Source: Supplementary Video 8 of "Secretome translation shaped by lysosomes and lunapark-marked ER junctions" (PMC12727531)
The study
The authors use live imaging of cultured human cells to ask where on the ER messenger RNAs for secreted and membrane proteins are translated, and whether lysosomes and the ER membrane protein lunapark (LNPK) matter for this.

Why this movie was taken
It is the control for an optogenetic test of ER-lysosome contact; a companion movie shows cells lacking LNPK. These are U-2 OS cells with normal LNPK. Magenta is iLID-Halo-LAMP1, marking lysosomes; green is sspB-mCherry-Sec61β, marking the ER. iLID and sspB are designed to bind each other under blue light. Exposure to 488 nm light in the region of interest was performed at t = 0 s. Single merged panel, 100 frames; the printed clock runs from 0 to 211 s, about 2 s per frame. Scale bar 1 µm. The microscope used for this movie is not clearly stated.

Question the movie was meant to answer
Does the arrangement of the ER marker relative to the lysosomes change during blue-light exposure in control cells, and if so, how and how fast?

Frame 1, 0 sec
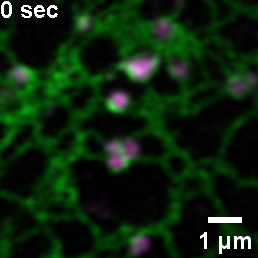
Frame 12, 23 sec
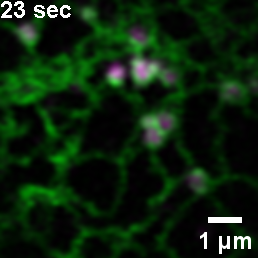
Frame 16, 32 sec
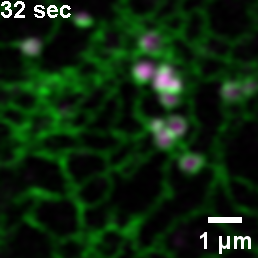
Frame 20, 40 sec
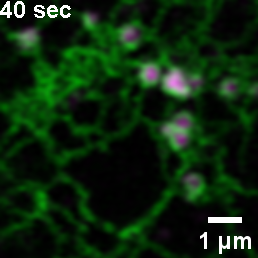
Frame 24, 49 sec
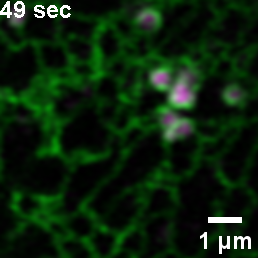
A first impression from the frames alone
A sheet-like ER patch beside the trio breaks up into tubules while the trio gains Sec61β. Close-ups at 0, 4, 10 and 17 s show a smooth, unperforated ER patch next to the trio. It narrows, touches the trio as a triangular web at 17 s, and is reduced to thin tubules by 23-29 s. The notes put the trio's first Sec61β rise (about a quarter) in this same period, but they discuss only the opening on the trio's other side. Inference: a small junction-associated sheet could be the local membrane source for the first coats, so early light-induced tethering may convert sheet to wrap and tubule. This matters because LNPK is linked to junctions and small sheets. Focus change or ordinary sheet-tubule exchange could look the same.

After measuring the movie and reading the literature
Small ER patch thins as lysosomes drift in
In one movie, one small dense patch of endoplasmic reticulum thins over about 25 seconds as three clustered lysosomes move into it, but similar patches far from lysosomes are lost about as often, and whether its membrane joins the lysosomes' coat was never tested.

The decisive tests are missing. There is no pre-light period (the 488 nm laser was on from the start), no dark or non-binding control, and no way to follow patch membrane. What follows concerns one patch and one three-lysosome cluster in one movie.

A dense ER patch of about 1.9 um2 lies between the large lysosome and the trio at 0 s. It falls below half by 19 s and is nearly gone by 45 s; even the part not covered by lysosomes thins to the average ER density by 23 s. Field sharpness is steady. The patch is mottled with small gaps, not smooth. A published STED study shows that such patches can be holed sheets or clustered, fast-moving tubules; this movie cannot tell which. The trio meanwhile travels about 1.3 um into the patch site, and its Sec61b rises by about a quarter. So the observation stands in part.

Is the patch the source of the coat? Nothing specific supports this. Of 52 separate patches in the movie, strong loss occurs in 6 of 25 near lysosomes, 3 of 13 far from them and 3 of 16 that no lysosome entered: similar rates, though counts are small and all are under light. In the matched early window, 3 of 5 other lysosomes gain more than 10%, one by 30% with almost unchanged surrounding ER; two do not gain. In frames 1-10, Sec61b is always brighter on the trio side away from the patch. Trio signal above its surrounding ER does not rise over frames 1-22, so moving from a void into dense ER may explain much of the apparent gain. That subtraction may also remove real coat, and the trio stays above its starting level when later in a void.

Several measurements favour the first reader. The patch is among the two most complete losses. The patch-facing side gains more, and is the brighter side in 5 of 6 measured frames from 23 s on; overlap could do the same. Timing is equivocal: the trio has about 80% of its gain by 10.6 s with 65% of patch pixels left, but density has made half its fall by then and the loss could suffice.

The best reading is ordinary ER remodelling coinciding with the recruitment that the paper reports (t1/2 7.9 s), about 70% likely. Patch-to-coat transfer is about 10% likely. The paper plots the recruitment; the patch is in none of the passages or panels examined.

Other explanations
1. Patch membrane feeds the first trio coat. About 10%. For: trio nears the patch from about 8-13 s; facing side 1.99 to about 3.0, far side 2.60 to about 3.2; facing side is the brighter in 5 of 6 measured frames from 23 s on; the amount lost is sufficient. Against: in 10 of 10 early frames (1-10) the side away from the patch is the brighter one (mean difference 0.43); overlapping patch light gives the same facing-side bias; 3 of 5 other lysosomes gain too. Not excluded.

2. Trio moves from a void into denser ER, and overlap light makes the early rise. May account for much of it (about 50%, compatible with the best explanation). For: core follows ring (rho 0.70) and core minus ring has no trend (rho 0.02). Against: the ring includes ER joined to the coat, so subtraction may remove real coat; back in a void after frame 24 (ring 0.69) the trio core averages 3.41, later 2.96, against 2.67 at the start, so some gain is probably real.

3. Local z-shift of the patch. About 10%; whole-field sharpness is constant but one plane cannot exclude it.

4. Light-driven sheet-to-tubule conversion without transfer. Less than 10%; sheet-like fraction is 0.281 in frames 1-15 and 0.307 later, so no general loss; no dark control.

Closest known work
Nearest opened: PMC6314542, live STED of ER: a continuum of sheets with dynamic nanoholes and clustered, fast-moving tubules mistaken for sheets. Same kind of patch; no lysosome tethering. Left as new: only the coincidence, in one event, with a trio gaining Sec61b.
PMC12727531 (source, opened): same recruitment; no source patch.
PMC6742417 (opened): ER tubule nanodomains; background.
PMC9314359 (opened): iLID/SspB and CRY2/CIB tethering of mitochondria to lysosomes causes fission; different organelle.
PMC6528812 (dense tubular matrices): not available, known only through citations.
PMC5021524, PMC6588657 (abstracts) and PMC11494354 (abstract): lunapark/atlastin at junctions, and ER rearrangement; no lysosome coats.

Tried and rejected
Withdrawn from my first draft: 'most coat signal rises before most of the patch is gone' as a decisive argument, because uncovered density and possible mass transfer make the timing equivocal; 'patches far from lysosomes disappear at least as often', because it rested on overlapping patch-frames (15% of 34 against 0% of 95) and became 3 of 13 against 6 of 25 once grouped into separate patches; 'all other lysosomes gain', because windows differed and the matched window gives 3 of 5 above 10%.
Also rejected: a 9-px disc that merged the patch with its neighbours; whole-field defocus; footprint total signal (4049 to 3852) as proof of mass conservation, since lysosomes enter it. The trio merges with the large lysosome at frames 23-24, so early analysis stops at frame 22.

